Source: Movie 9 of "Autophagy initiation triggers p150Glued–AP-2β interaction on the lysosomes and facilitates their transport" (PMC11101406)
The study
The authors use cultured neurons, HEK293T cells and Rat2 rat fibroblasts to ask how the p150Glued subunit of dynactin and the AP-2β subunit of the AP-2 adaptor come together, and what mTORC1, autophagy, the protein CLIP-170 and microtubules have to do with it.

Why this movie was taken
CLIP-170 binds microtubule plus ends, so the authors checked microtubule dynamics in Rat2 cells with and without CLIP-170 knockdown. The label reads siCTRL: this is the control, a cell given a negative-control siRNA. The cell expresses EB3-GFP (green), a marker that highlights dynamic (growing) microtubule plus ends. Single panel, live imaging. No clock is printed, and the frame interval is not given in the text available; the file has 600 frames. A scale bar is drawn at lower right, but its length is not stated for this movie.

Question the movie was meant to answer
How does EB3-GFP behave over time in a control cell, as the reference for comparison with a CLIP-170 knockdown cell?

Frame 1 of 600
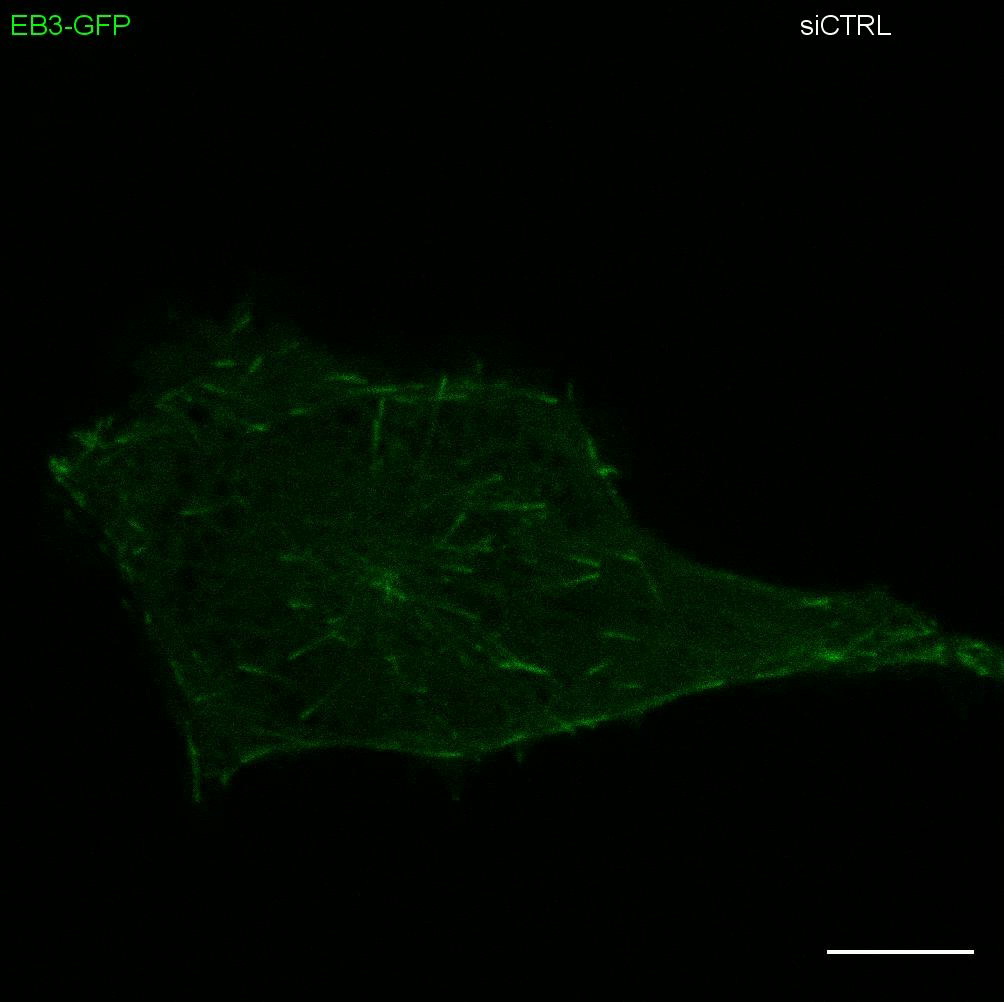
This Rat2 fibroblast is running a microtubule array in which many ends are probably growing at once. A microtubule extends by adding GTP-tubulin at its plus end, and EB3 binds the young lattice there, before nucleotide hydrolysis and phosphate release are complete. As the lattice matures EB3 lets go, so each growing end carries a short comet that is lost when growth stops. From other work, EB proteins also recruit CLIP-170, which in turn can bring p150Glued to the plus end. This cell received control siRNA, so its CLIP-170 should be intact, and its comets set the baseline for judging whether knockdown alters growth.

EB3-GFP marks dozens of separate short streaks over a dim haze of unbound protein. Several streaks fan out around a brighter focus in the cell body, probably the centrosome, where many microtubules start. Others lie along the cell margins, suggesting that microtubules reaching the cortex bend and run beside it, and EB3 is also concentrated in the narrow process and at the pointed corners. The long streaks imply extended EB3-binding regions, as expected with brisk growth, though overexpressed EB3 or movement during the scan could lengthen them. A single frame cannot give direction or speed.

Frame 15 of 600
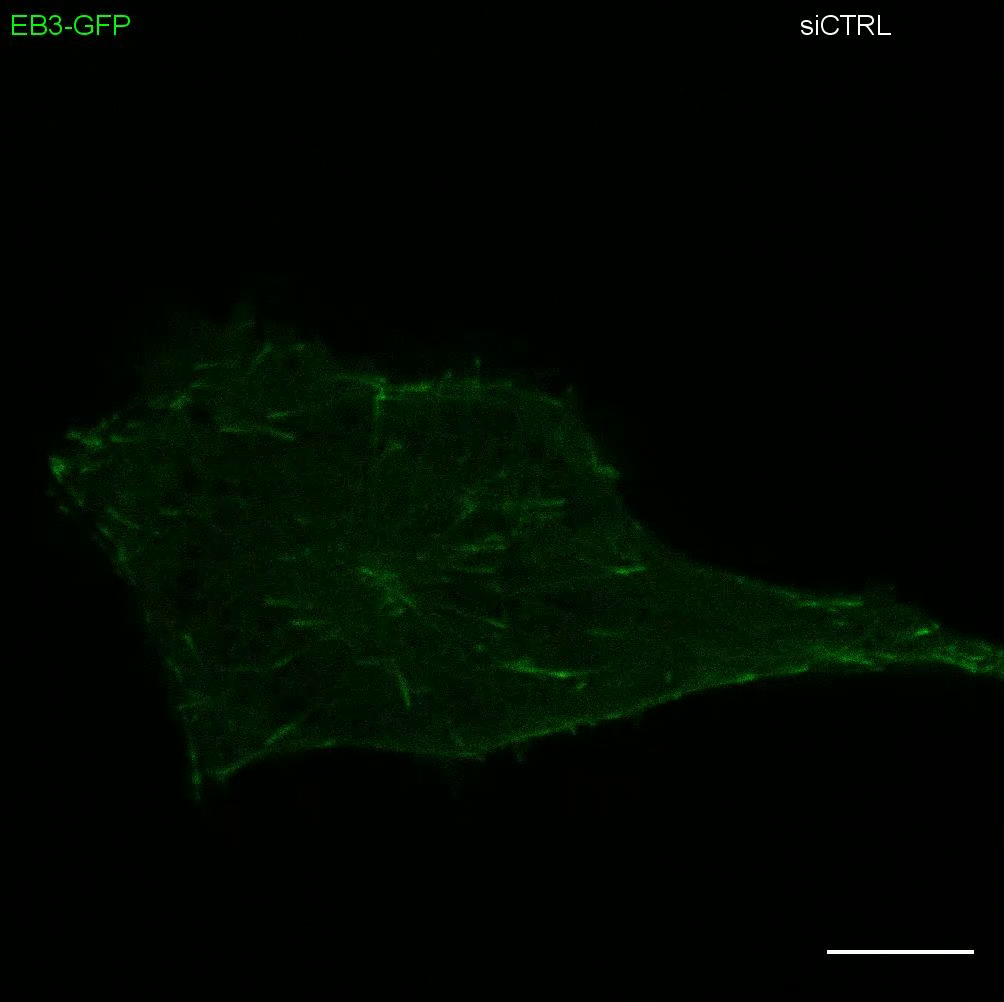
Microtubules are now visibly polymerizing outward from the centrosomal region. EB3 comets keep a recognizable streak while advancing over successive frames: one below the focus brightens and heads for the near margin, one travels obliquely toward the lower corner, and a pair beside the narrow process shifts toward it and converges. This supports the earlier reading of the focus as an organizing centre with plus ends facing the periphery. The streaks move because EB3 exchanges rapidly, binding newly added lattice at the front and leaving older lattice behind, rather than because microtubules slide.

Growth also meets its limit at the cortex. A comet aimed at the upper edge reaches it and remains lit at the contact, while a neighbouring one there fades, probably as growth paused or switched to shortening; leaving the focal plane could look the same. The cell outline barely changes, so this turnover is occurring within a stable cell shape. Speed cannot be given without a frame interval.

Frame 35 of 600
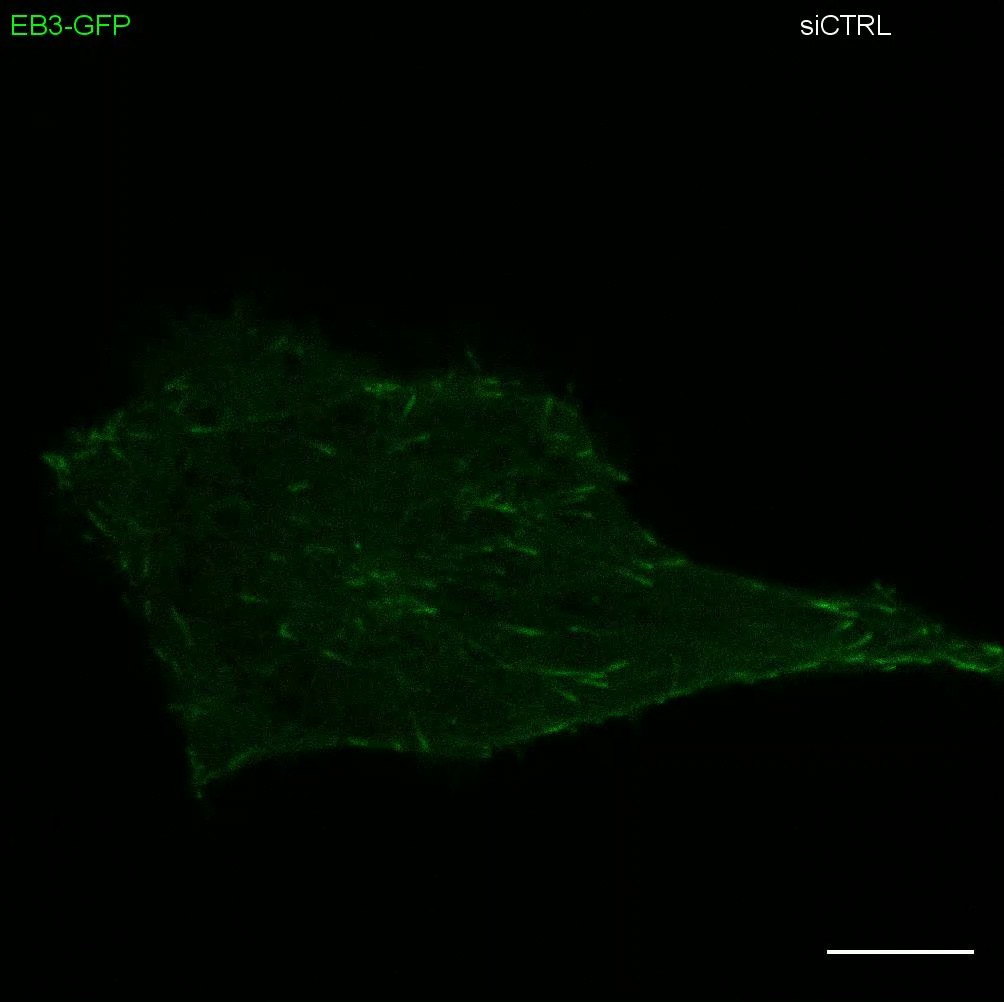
Microtubules launched from the centrosomal region keep growing until they meet the cortex, while other ends grow on different courses. The comet below the focus advances at a fairly even pace and now reaches the near margin. On the opposite side, the vertical streak under the bright contact fades while a short fresh comet heads for the same stretch of edge, so new plus ends arrive as older ones lose their EB3.

Toward the narrow process, what looked like one long streak resolves into several comets following nearly the same path, then fanning apart and bending. Neighbouring microtubules probably share a track here, perhaps guided by existing filaments, which means part of the length I earlier credited to long EB3 regions may be overlapping comets.

Not every end is radial: one comet in the upper cell body travels inward from the far side. Its microtubule may curve back or start away from the centrosome, so the outward pattern is a bias rather than a rule.

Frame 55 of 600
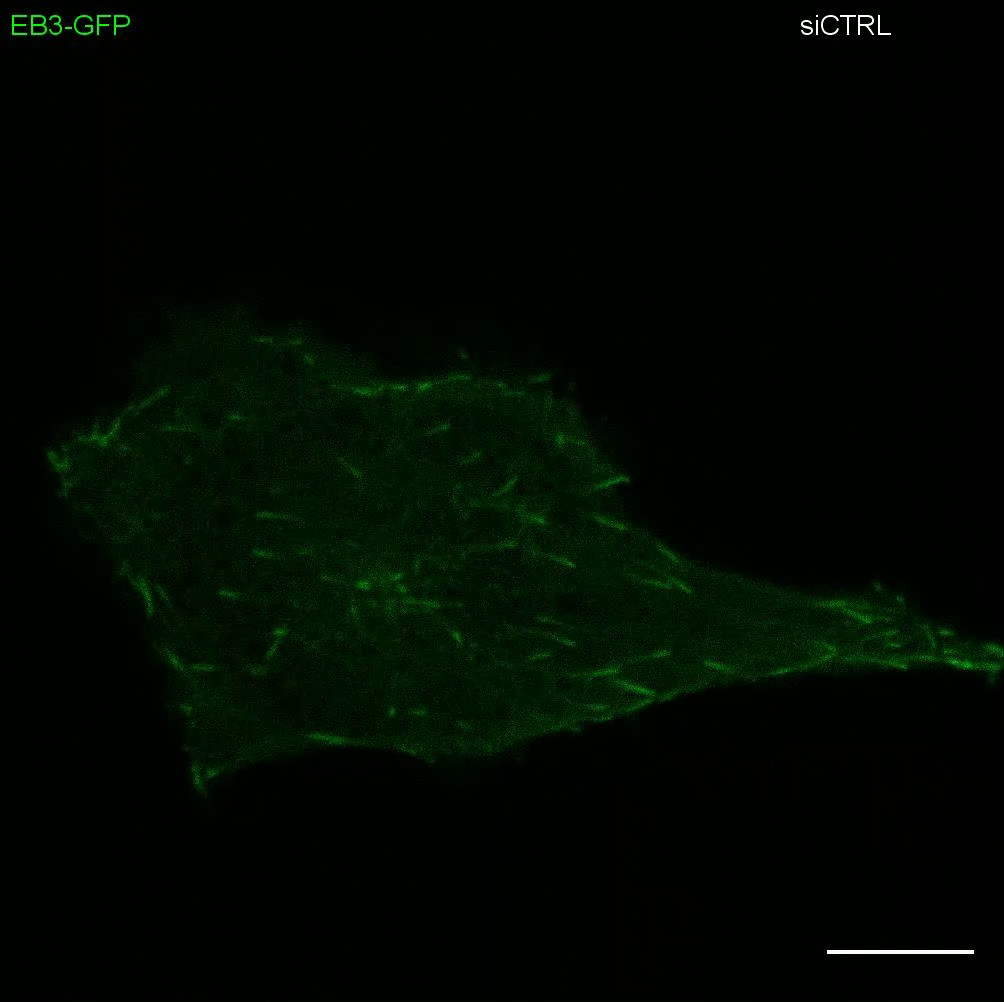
The cell keeps replacing plus ends: new growth leaves the centrosomal region as older microtubules finish at the cortex. A fresh comet emerges from the focus and heads toward the near margin, while the one that had reached that margin dims and disappears there. Its growth probably ended in a pause or catastrophe, though loss from focus remains possible. The short comet aimed at the far edge also fades on arrival.

Several ends growing toward the shoulder and the base of the process advance steadily by similar distances, suggesting that they share much the same tubulin supply and polymerization factors. The comets that shared a track have separated, one continuing along the cell and another reaching the near cortex, which supports overlap as part of the earlier long streak.

Comets also move toward the opposite side, and the inward-growing end keeps its course. EB3 now lies in a line of short segments along the far edge, consistent with plus ends growing along the cortex after contact.

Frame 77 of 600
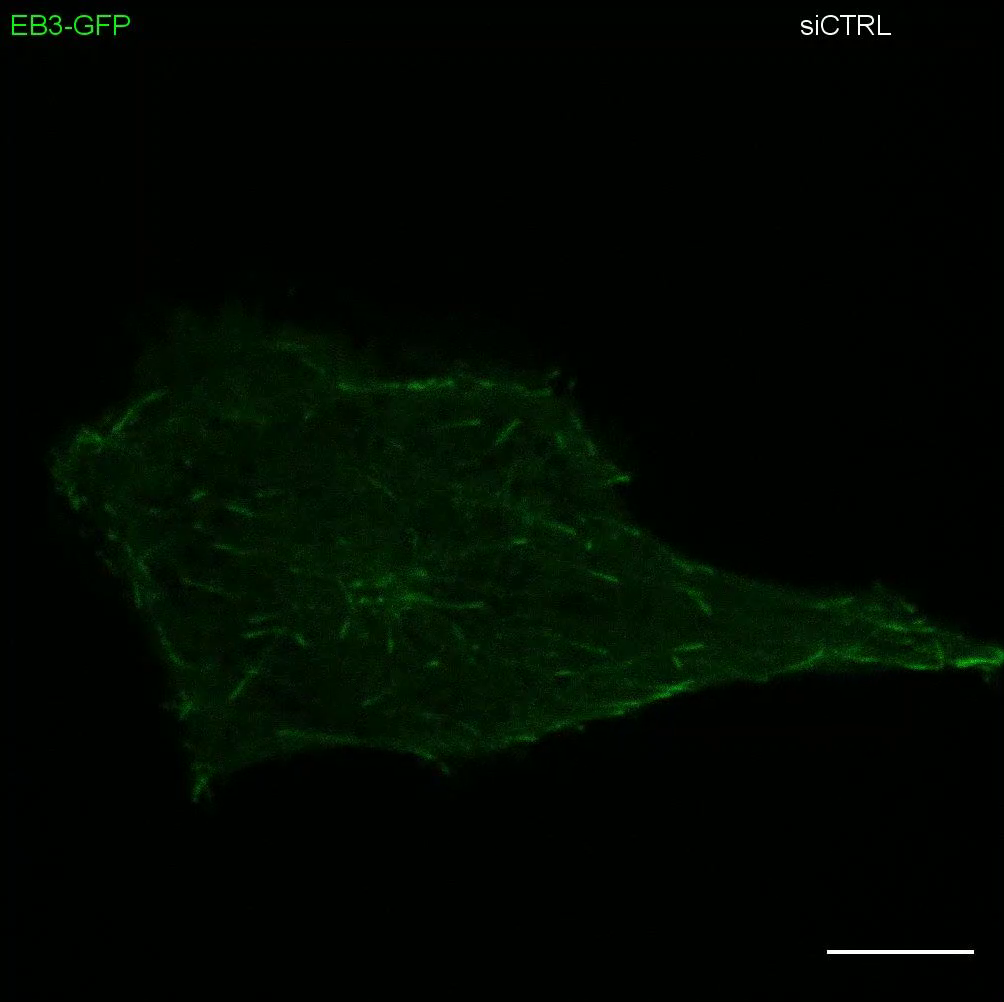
The centrosomal region sends out several new microtubules close together. Short EB3 comets now fan from the focus toward the near margin and the lower corner, while another grows steadily toward the process. This clustered start strengthens the case for a centrosome, although regrowth of shortened microtubules would look the same as fresh nucleation.

At the base of the process, a plus end that approached the near margin obliquely swings into line with it, and EB3 lengthens into a streak along the edge. So contact does not always end growth: the end is deflected and probably keeps polymerizing along the cortex, feeding microtubules toward the process. Overlapping ends may add to the streak. At the pointed projection of the shoulder, EB3 stays lit without advancing, so either one end is stalling slowly or arrivals keep replacing each other.

The inward-growing end keeps its pace across the mid-cytoplasm while its EB3 fades. A pause or catastrophe should stop it first, so it is probably leaving the focal plane as it grows.

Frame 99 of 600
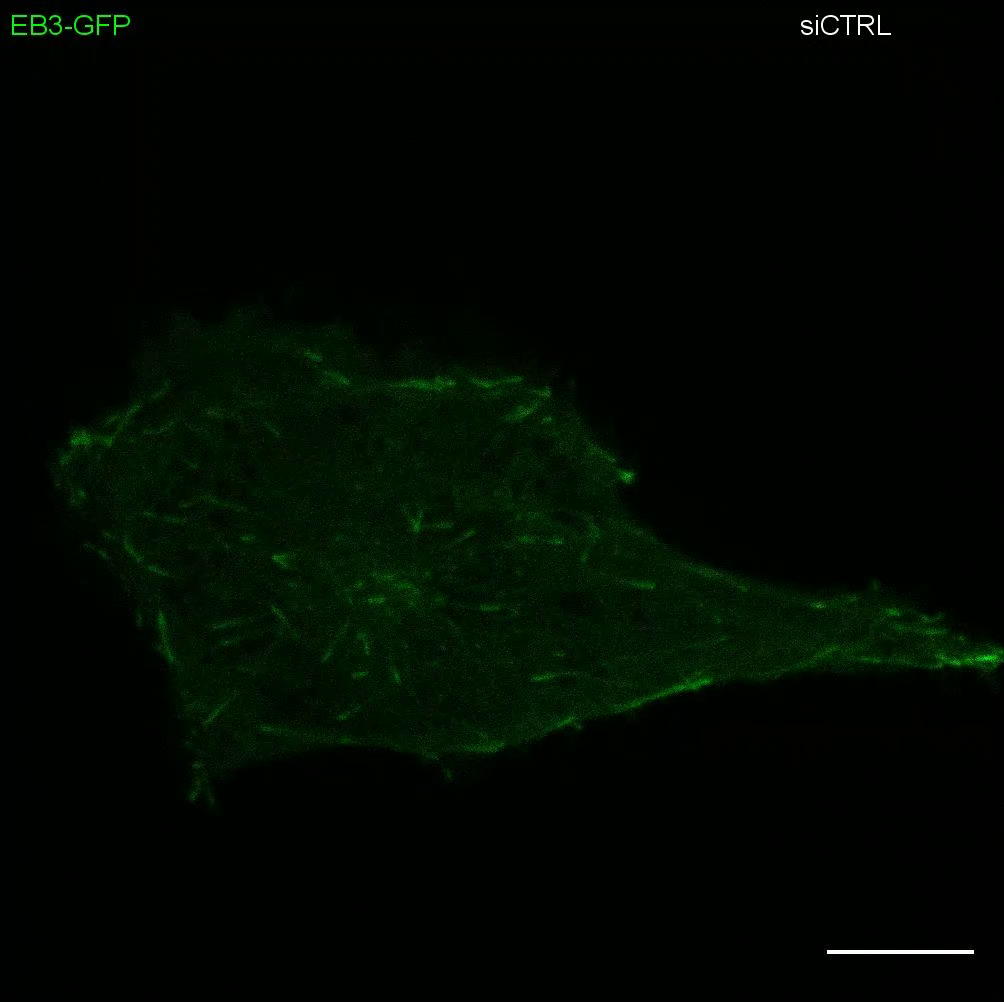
Two or more microtubules now meet at a point on the far side of the focus, away from any edge. A comet that climbed from the focus ends its advance there and EB3 brightens at the spot. One arm then grows steadily from it toward the process side, as if the same plus end had turned sharply, while the fading inward-growing end probably arrives from the opposite direction and a short arm starts toward the far edge. In other fibroblasts Golgi membranes nucleate microtubules, so a second start site is possible, but a comet can be seen coming in and one steadily leaving, which favours turning and crossing.

Two ends heading for the upper corner of the shoulder advance together and crowd near the edge, consistent with a shared destination. At the base of the process, an oblique plus end runs into the lit margin and loses its separate streak there, so overlapping arrivals do help maintain that long EB3 band. At the pointed projection EB3 contracts into a brighter, compact spot that does not advance, so ends probably accumulate or stall there rather than grow freely.

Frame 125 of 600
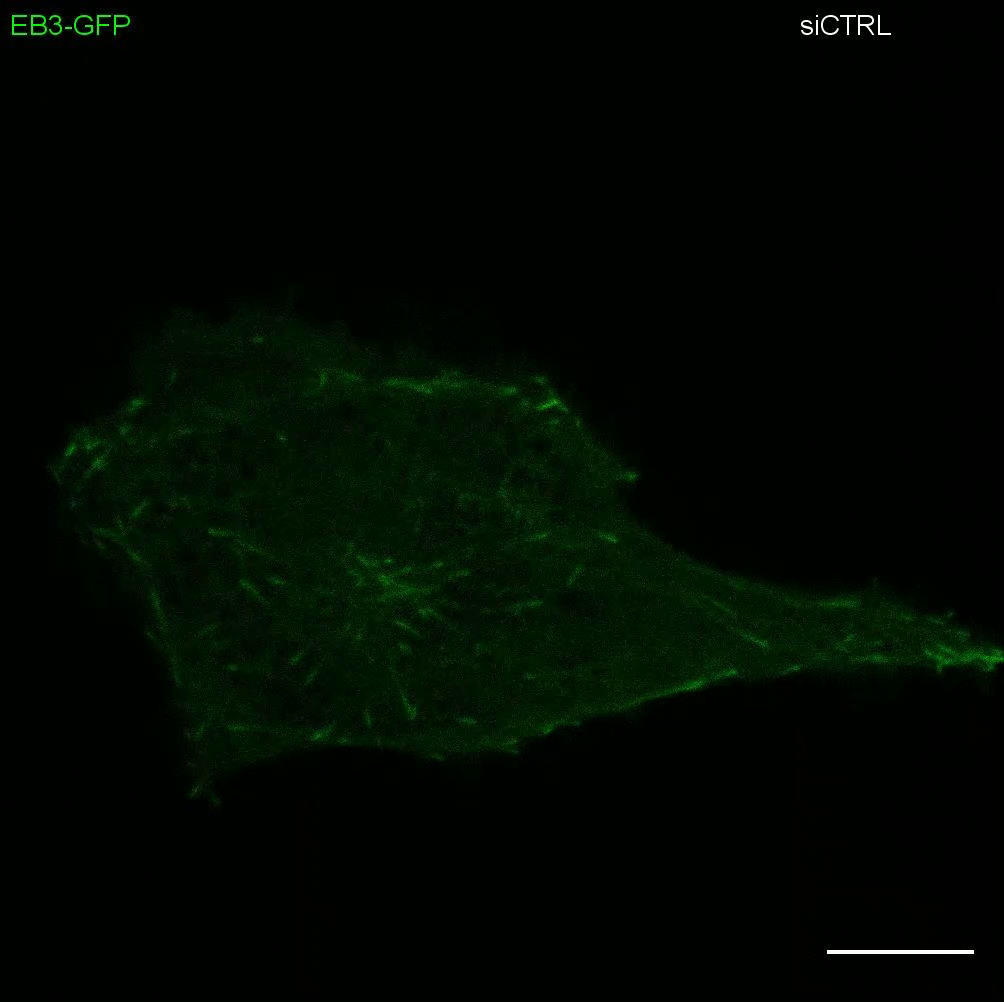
The aster brightens into its most compact form so far. About two dozen plus ends lie around the focus throughout, but from mid-interval EB3 concentrates close to it, and short comets fan mainly toward the near margin and the narrow process. More EB3 with little change in comet number could mean younger ends packed near the centre, by nucleation or rescue; a small focal shift could also bring more of the aster into view.

The arm that left the meeting point on the far side keeps growing toward the process side before fading, a second reaches a short way toward the far edge, and the point itself then dims. No further comets follow, which fits a chance crossing or turn better than a lasting nucleation site.

Toward the side opposite the process, comets follow one another along nearly the same line, again suggesting shared tracks. At the shoulder's upper corner, EB3 briefly forms a hook before resolving into short, bright segments, so ends probably bend against the cortex there. One comet keeps growing into the base of the process, while the cell outline stays stable.

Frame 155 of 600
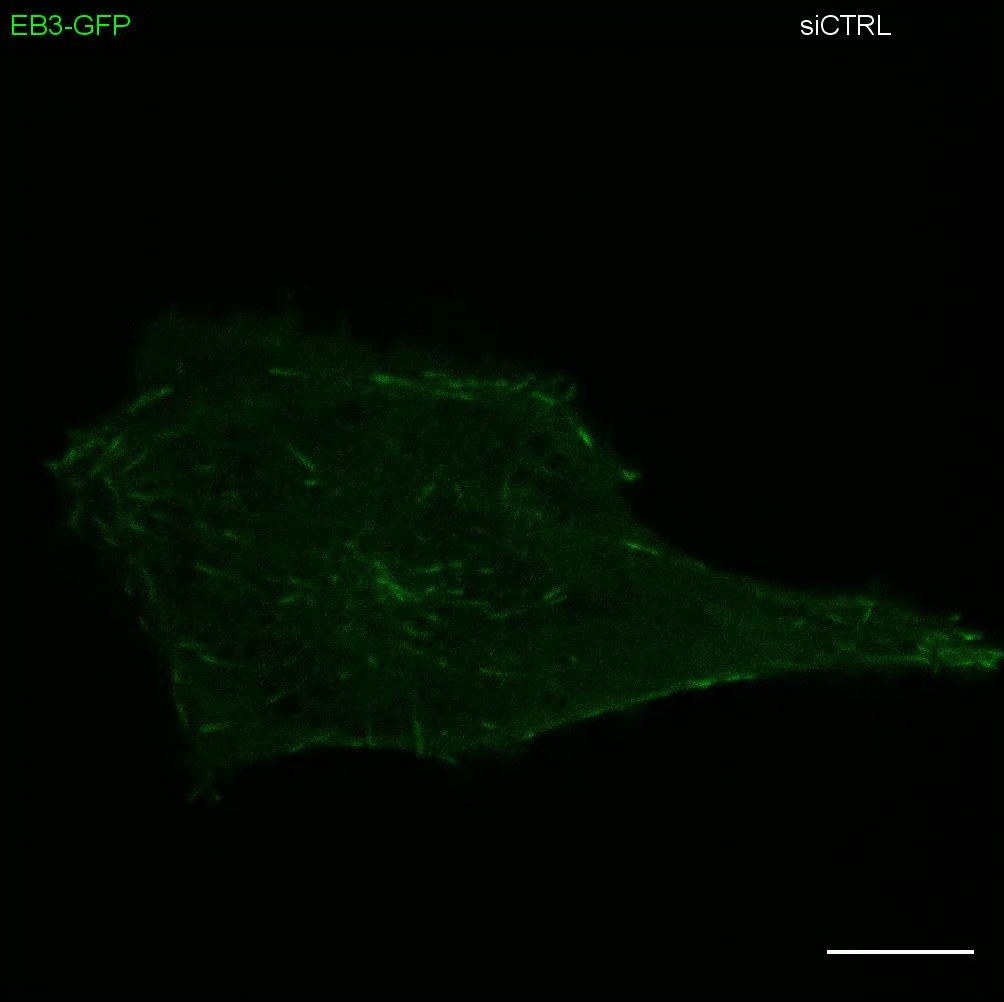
The burst of microtubules from the centrosomal region spreads into the cell. Its short EB3 comets separate from the focus, leaving a compact bright core, and many now lie on the side facing the process. Release seems to come in uneven pulses, though the count near the focus is noisy.

The cortex treats arriving ends differently. Two plus ends grow toward the near margin almost head-on: one advances steadily, touches the edge near mid-interval, stays lit there without advancing and then dims, while the other first stalls short of it and reaches it only late. Halting at the edge with catastrophe delayed would explain the lit contact, as would successive ends reusing one track. At the shoulder, by contrast, a comet rounds the upper corner and runs down the slanted edge, and another moves along the far margin away from the process. This strengthens the reading that shallow contact redirects growth.

Another end in the upper cell body grows steadily inward, so non-radial growth recurs. A comet also enters the process along its upper side, and EB3 streaks gather at the opposite pointed corner, so microtubules continue to explore both ends of the cell.

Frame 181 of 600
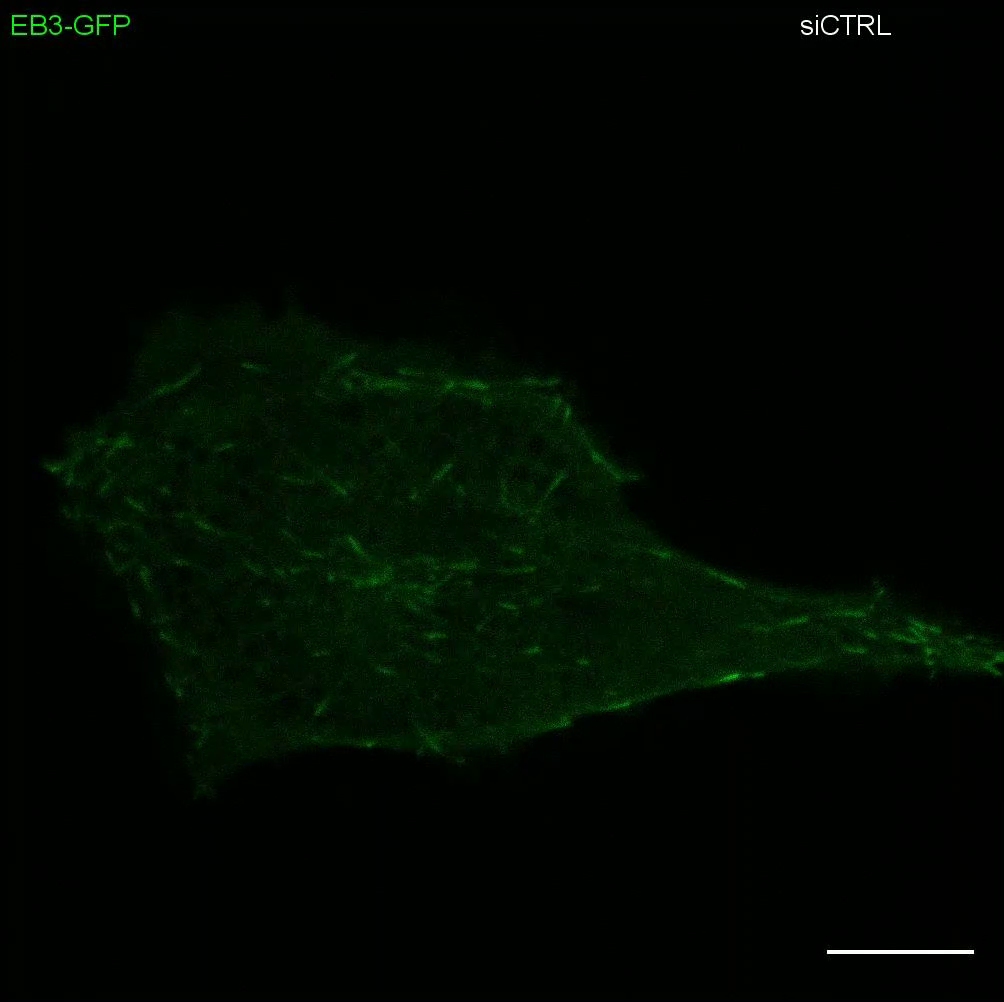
The centrosomal region keeps releasing plus ends, without the lull that came before the last burst, so its output looks less pulsed than I suggested. EB3 comets surround the focus throughout and many head toward the process, while one emerges on the opposite side and grows into territory that had few.

Microtubules along the far margin do not share one polarity. One comet there moves away from the process while another, nearer the pointed corner, moves toward it. Ends probably turn whichever way they strike the edge.

At the shoulder, EB3 travels down the slanted margin to the pointed projection, which favours successive arrivals over one stalled end as the reason it stays lit. At the near margin, one of the two head-on comets is lost and the other gives way to an oblique streak, by deflection or replacement.

The inward-growing end keeps advancing mid-cytoplasm, while others nearby grow toward the shoulder.

